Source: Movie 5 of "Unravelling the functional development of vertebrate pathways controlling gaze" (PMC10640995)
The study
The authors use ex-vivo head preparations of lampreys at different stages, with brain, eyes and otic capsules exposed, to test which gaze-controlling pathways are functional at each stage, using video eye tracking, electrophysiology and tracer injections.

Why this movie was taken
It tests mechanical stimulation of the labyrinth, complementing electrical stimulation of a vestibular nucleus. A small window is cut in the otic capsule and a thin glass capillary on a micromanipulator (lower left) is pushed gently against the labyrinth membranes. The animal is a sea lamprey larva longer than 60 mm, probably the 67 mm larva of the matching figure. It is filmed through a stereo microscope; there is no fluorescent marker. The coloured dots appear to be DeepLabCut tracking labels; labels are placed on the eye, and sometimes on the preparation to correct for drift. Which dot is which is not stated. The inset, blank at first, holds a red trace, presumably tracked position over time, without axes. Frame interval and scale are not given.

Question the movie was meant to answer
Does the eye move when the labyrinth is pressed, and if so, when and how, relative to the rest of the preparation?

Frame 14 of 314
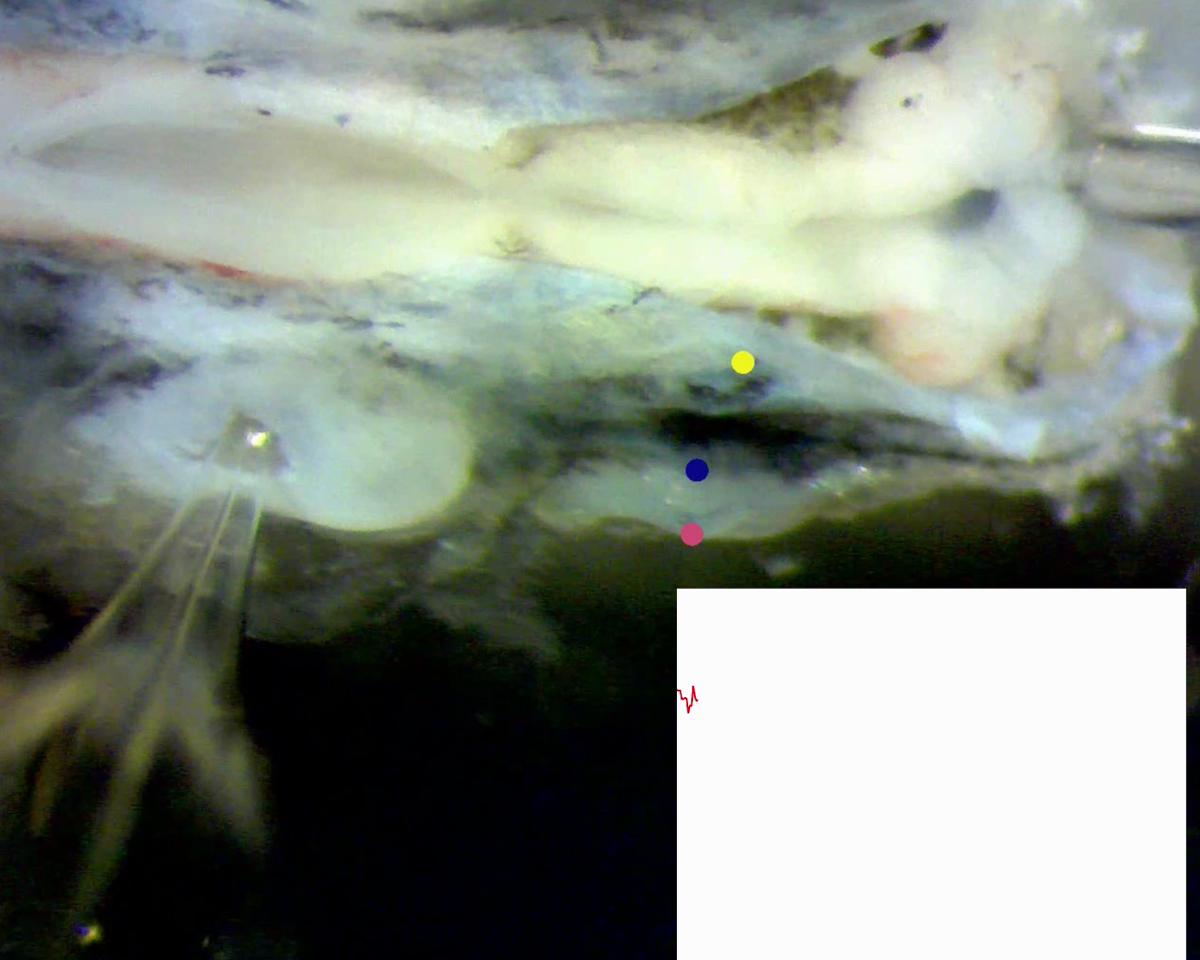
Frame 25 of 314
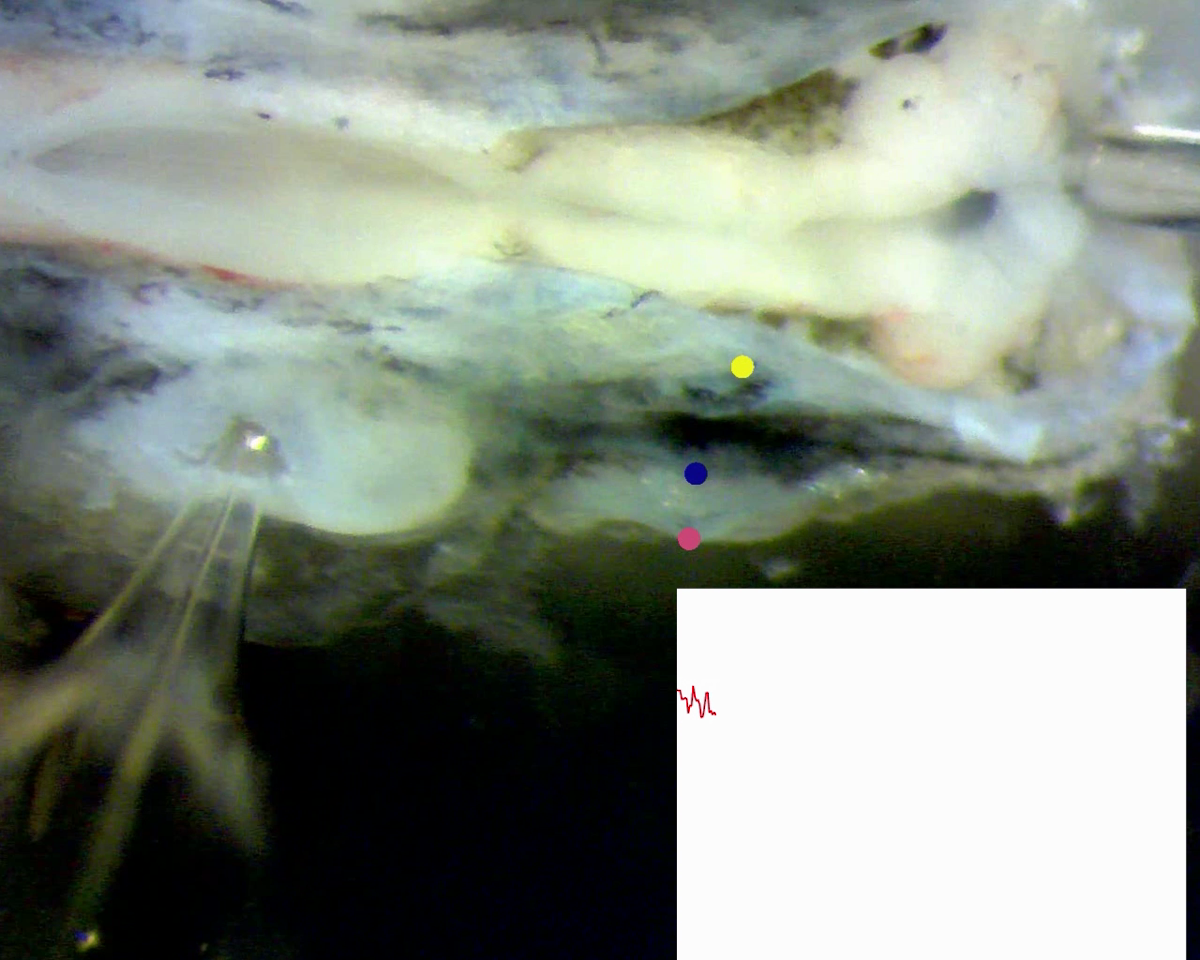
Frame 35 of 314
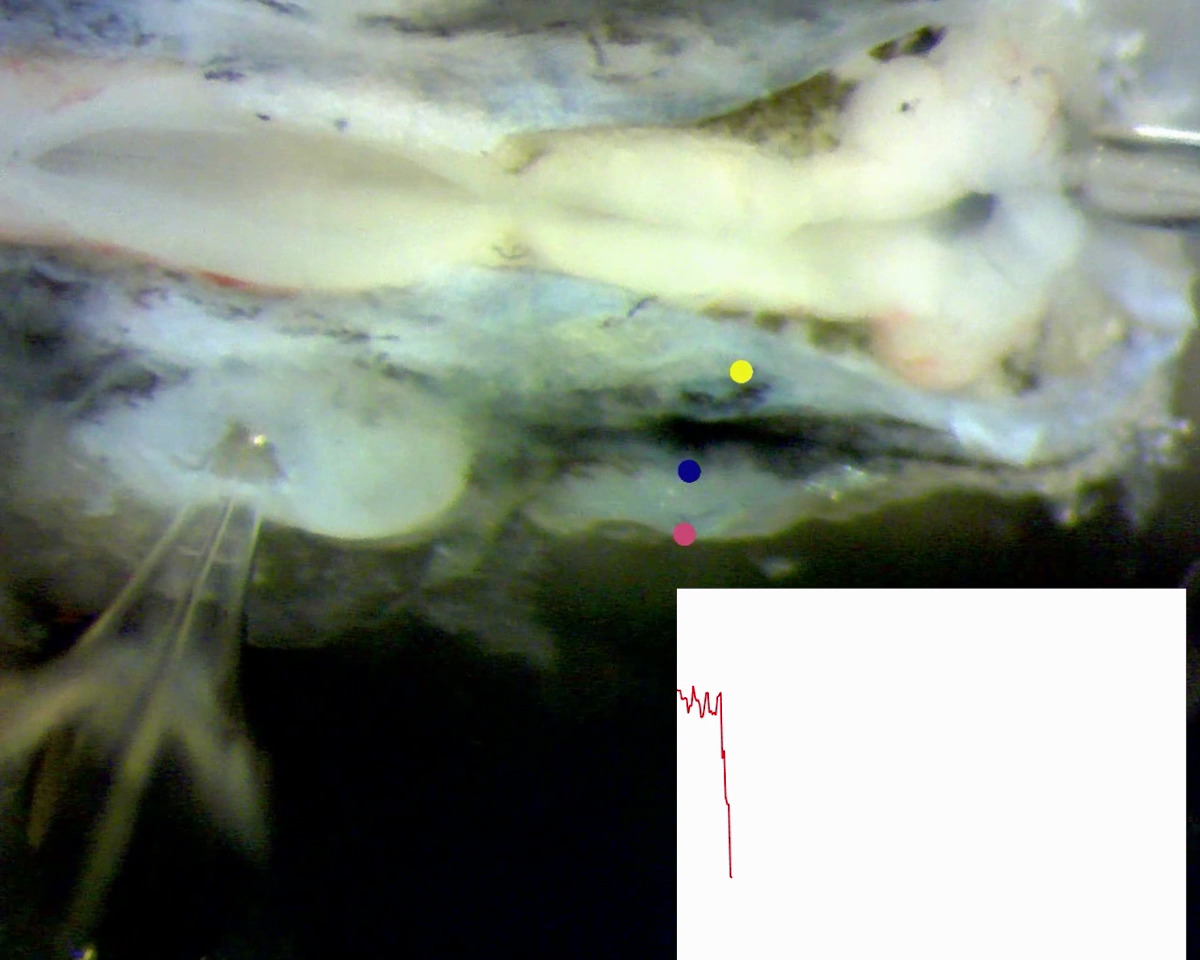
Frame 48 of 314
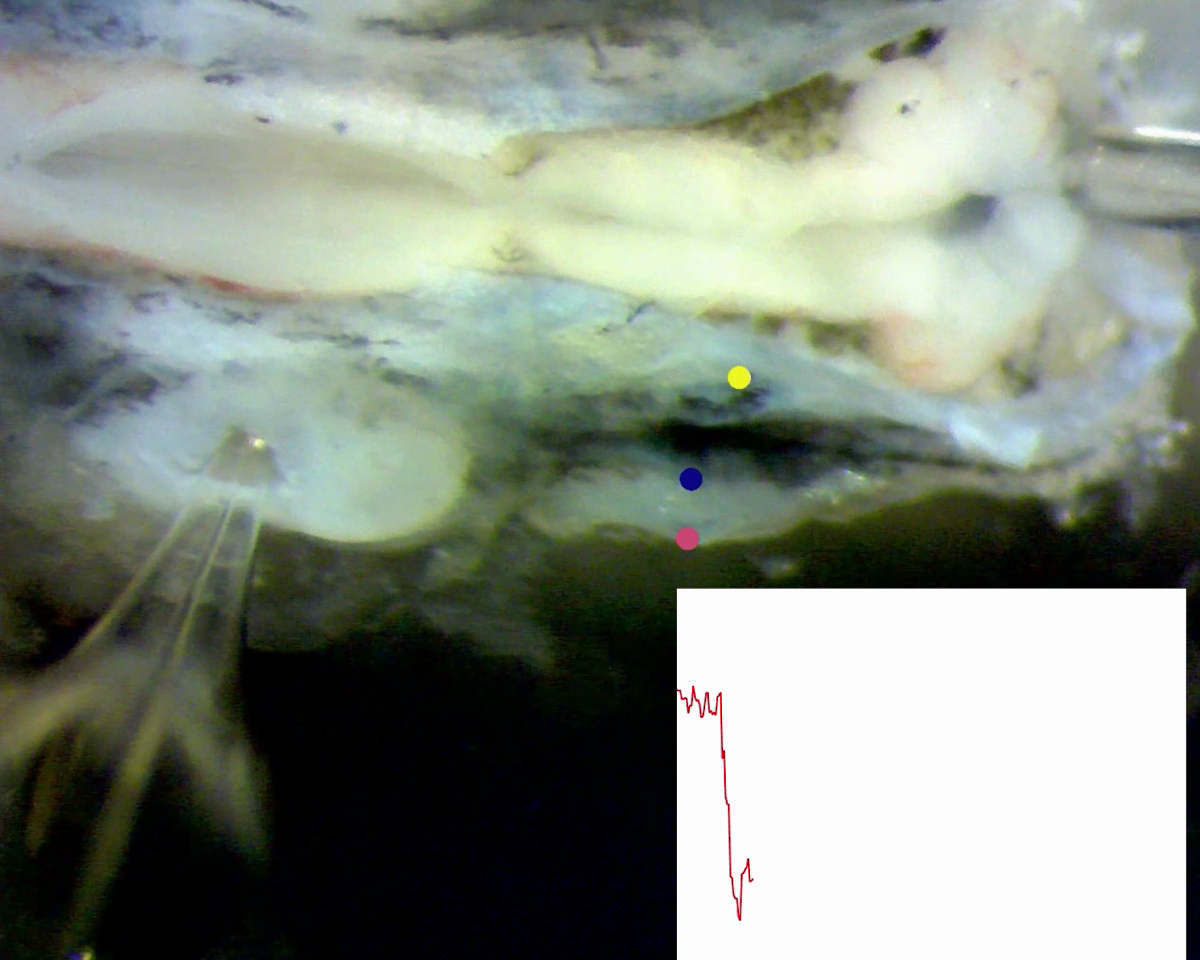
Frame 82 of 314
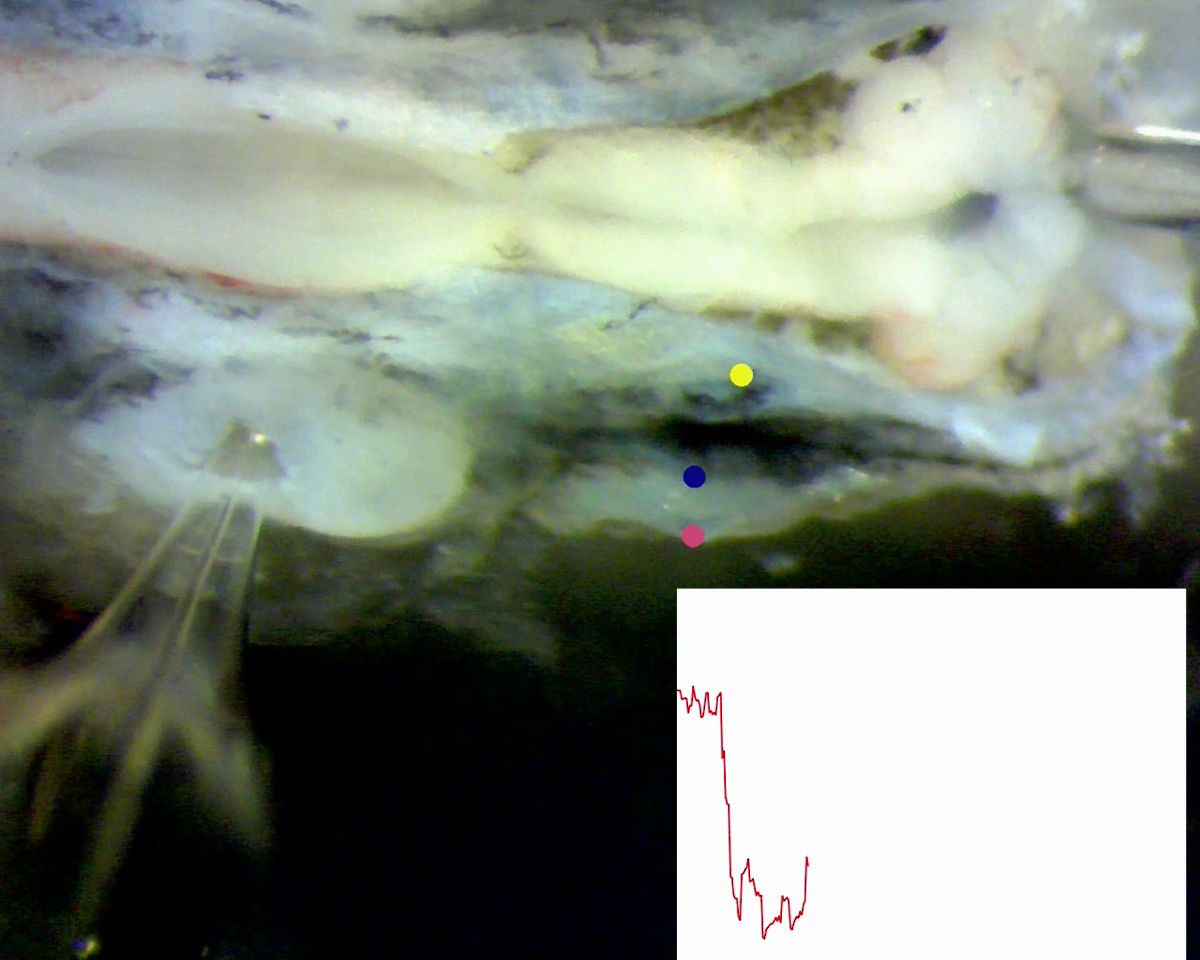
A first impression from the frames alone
The two troughs of the first excursion have different makeup: an early inward eye component, then a tissue-driven hold. Seen: by frames 35-36 both eye labels have shifted slightly inward while the tissue label moves outward. By frames 45-48 the inner eye label has moved back outward and the trace has partly rebounded. By about frame 54 the trace is low again, now because the tissue label has moved farther out while the inner eye label is nearly still. Surface specks do not clearly share the early inward step, so part of it may be label error. Inference: a brief phasic muscle pull riding on slower passive deformation would give this sequence; so would a fast elastic snap followed by creep. The early component is the best place to look for a reflex.

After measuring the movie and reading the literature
Pressed lamprey ear: eye moves in, orbit rebounds
In one press on the inner ear of one lamprey larva, the eye and much of the side of the head shifted as the push began, then the eye and only its close surroundings moved back outward while the pressing needle barely moved; the movie cannot say whether muscle or passive tissue did this.

The tests that would settle cause (muscle block, muscle recording, a push signal) are missing and cannot be run here. What follows is movement in one larva, with the full sequence in 1 of 2 excursions.

The reader's sequence is real. The inset trace is eye position against a tissue label (R2 0.996). At its first low the eye labels have moved inward and the tissue label outward; at the second the eye labels have come back and the tissue label has gone further out. Eye texture confirms it. Outward drift of the preparation hides the inward step in stills, but relative to the brain the specks reach -3.9 px at frame 38 and are near zero at frame 44. All 4 of 4 eye patches go inward; 2 of 4 return fully.

Mapping the whole field shows two movements with different footprints. From frame 28 to 38 the strain is broad: medial wall outward from capsule toward eye, lateral edge and eye inward, while the capillary moves too. This looks like the push itself. From frame 40 to 46 the outward return is local. It peaks at +4.0 px over the eye, reaches the wall above it, and is near zero over capsule, capillary and rostral tip.

My first reading, that the whole side of the head slips, was wrong. Against adjacent pigmented tissue the eye offset is held (-3.5, then -4.2 px), so the return includes the orbit, not the eye alone. Against capsule, gap and shelf the eye's transient remains (capsule edge -3.1, then +1.2). The reader's 'transient eye step, then tissue-dominated hold' therefore survives as a description, though neither part belongs to eye or tissue alone.

Cause is open. Passive strain followed by creep or stick-slip of the orbit is my first choice, at about even odds: non-eye tissue and capillary share the onset, and orbital tissue shares the return. Against a simple elastic push, specks do not dip on release at matched wall position (-3.4 loading, -0.5 unloading), and the return happens with the push site nearly still. A phasic muscle pull would also fit; coarse sampling means simultaneous onset cannot exclude a reflex.

The paper reports an eye movement confirming a vestibulo-ocular reflex and plots an averaged trace (Figure 2C), without this split. Electrically evoked movements in Figure 1F and Video1 show that larval eyes can move actively. Subtracting a nearby tissue label mixes the two movements; brain or capsule references plus muscle recording would separate them.

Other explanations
1) Phasic muscle pull riding on passive deformation (first reader): about 0.25. For: return centred on the eye while the push site is still; dip at push onset, not at first release; the paper describes larval eye movement as translation toward the cartilage and Figure 1F shows a brief 1-2.5 px electrically evoked movement in a 68 mm larva (pixel scale may differ). Against: non-eye tissue takes the inward step at the same frame; the return is shared by orbital tissue; full sequence in only 1 of 2 excursions. Simultaneous onset does NOT exclude a reflex, since true sampling (about 80 ms if playback is 30 fps) may exceed a short reflex delay. 2) Tonic reflex holding the eye inward against its orbit: about 0.15. For: speck-to-pigment offset held in 2 of 2 excursions (-3.5 to -4.2; -2.0). Against: it is absent against capsule, gap and shelf. 3) Contraction or relaxation of remnant muscle around the orbit causing the return: about 0.1. 4) DeepLabCut label error: under 0.05; texture shows the step. 5) Camera movement: rejected, structures move differently relative to brain.

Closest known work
Nearest: PMC10640995 (opened, passages and figures): same movie and push, reported as a VOR eye movement; it does not separate eye from tissue motion. PMC9365791 (opened, passages): lamprey eye-brain-labyrinth preparation with platform roll and dorsal rectus EMG; same reflex, but natural rotation and muscle recording, no pressing. PMC10927385 (opened, passages): goggle slippage dissociates head and eye signals in human video head-impulse tests; same kind of tracking confound, different system. PMC5099239 (opened by keyword; only reference lists returned): amphibian VOR development, nothing comparable read. Left as new: the split of this one trace into a broad onset strain and an eye-centred return.

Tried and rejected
Whole-side slip as the cause of the return: refuted by the map and 4 of 4 capsule, gap and shelf patches. 'The transient is only a choice of reference': narrowed; held against nearby tissue, transient against brain, capsule, gap, shelf and capillary. The offset to pigment is not constant either: caudal margin grows from -3.3 to -6.5, rostral specks from -2.2 to -3.4. Its correlation with label tissue-minus-eye (0.96-0.975) is expected since both use nearby tissue, so it is weak support. Label error: rejected. A speck patch outside the tissue overlapped the inset edge: dropped. First yellow-dot threshold clipped, redone. Eye as a single-valued function of wall position: roughly holds for outer margin (-8.0/-7.6), fails for specks (-3.4/-0.5). The rostral margin patch changes shape and is weak evidence. Control, Video1 (electrical stimulation, no push): eye-side patch +9.6, capsule +2.1, jaw +0.4 px at frame 60.

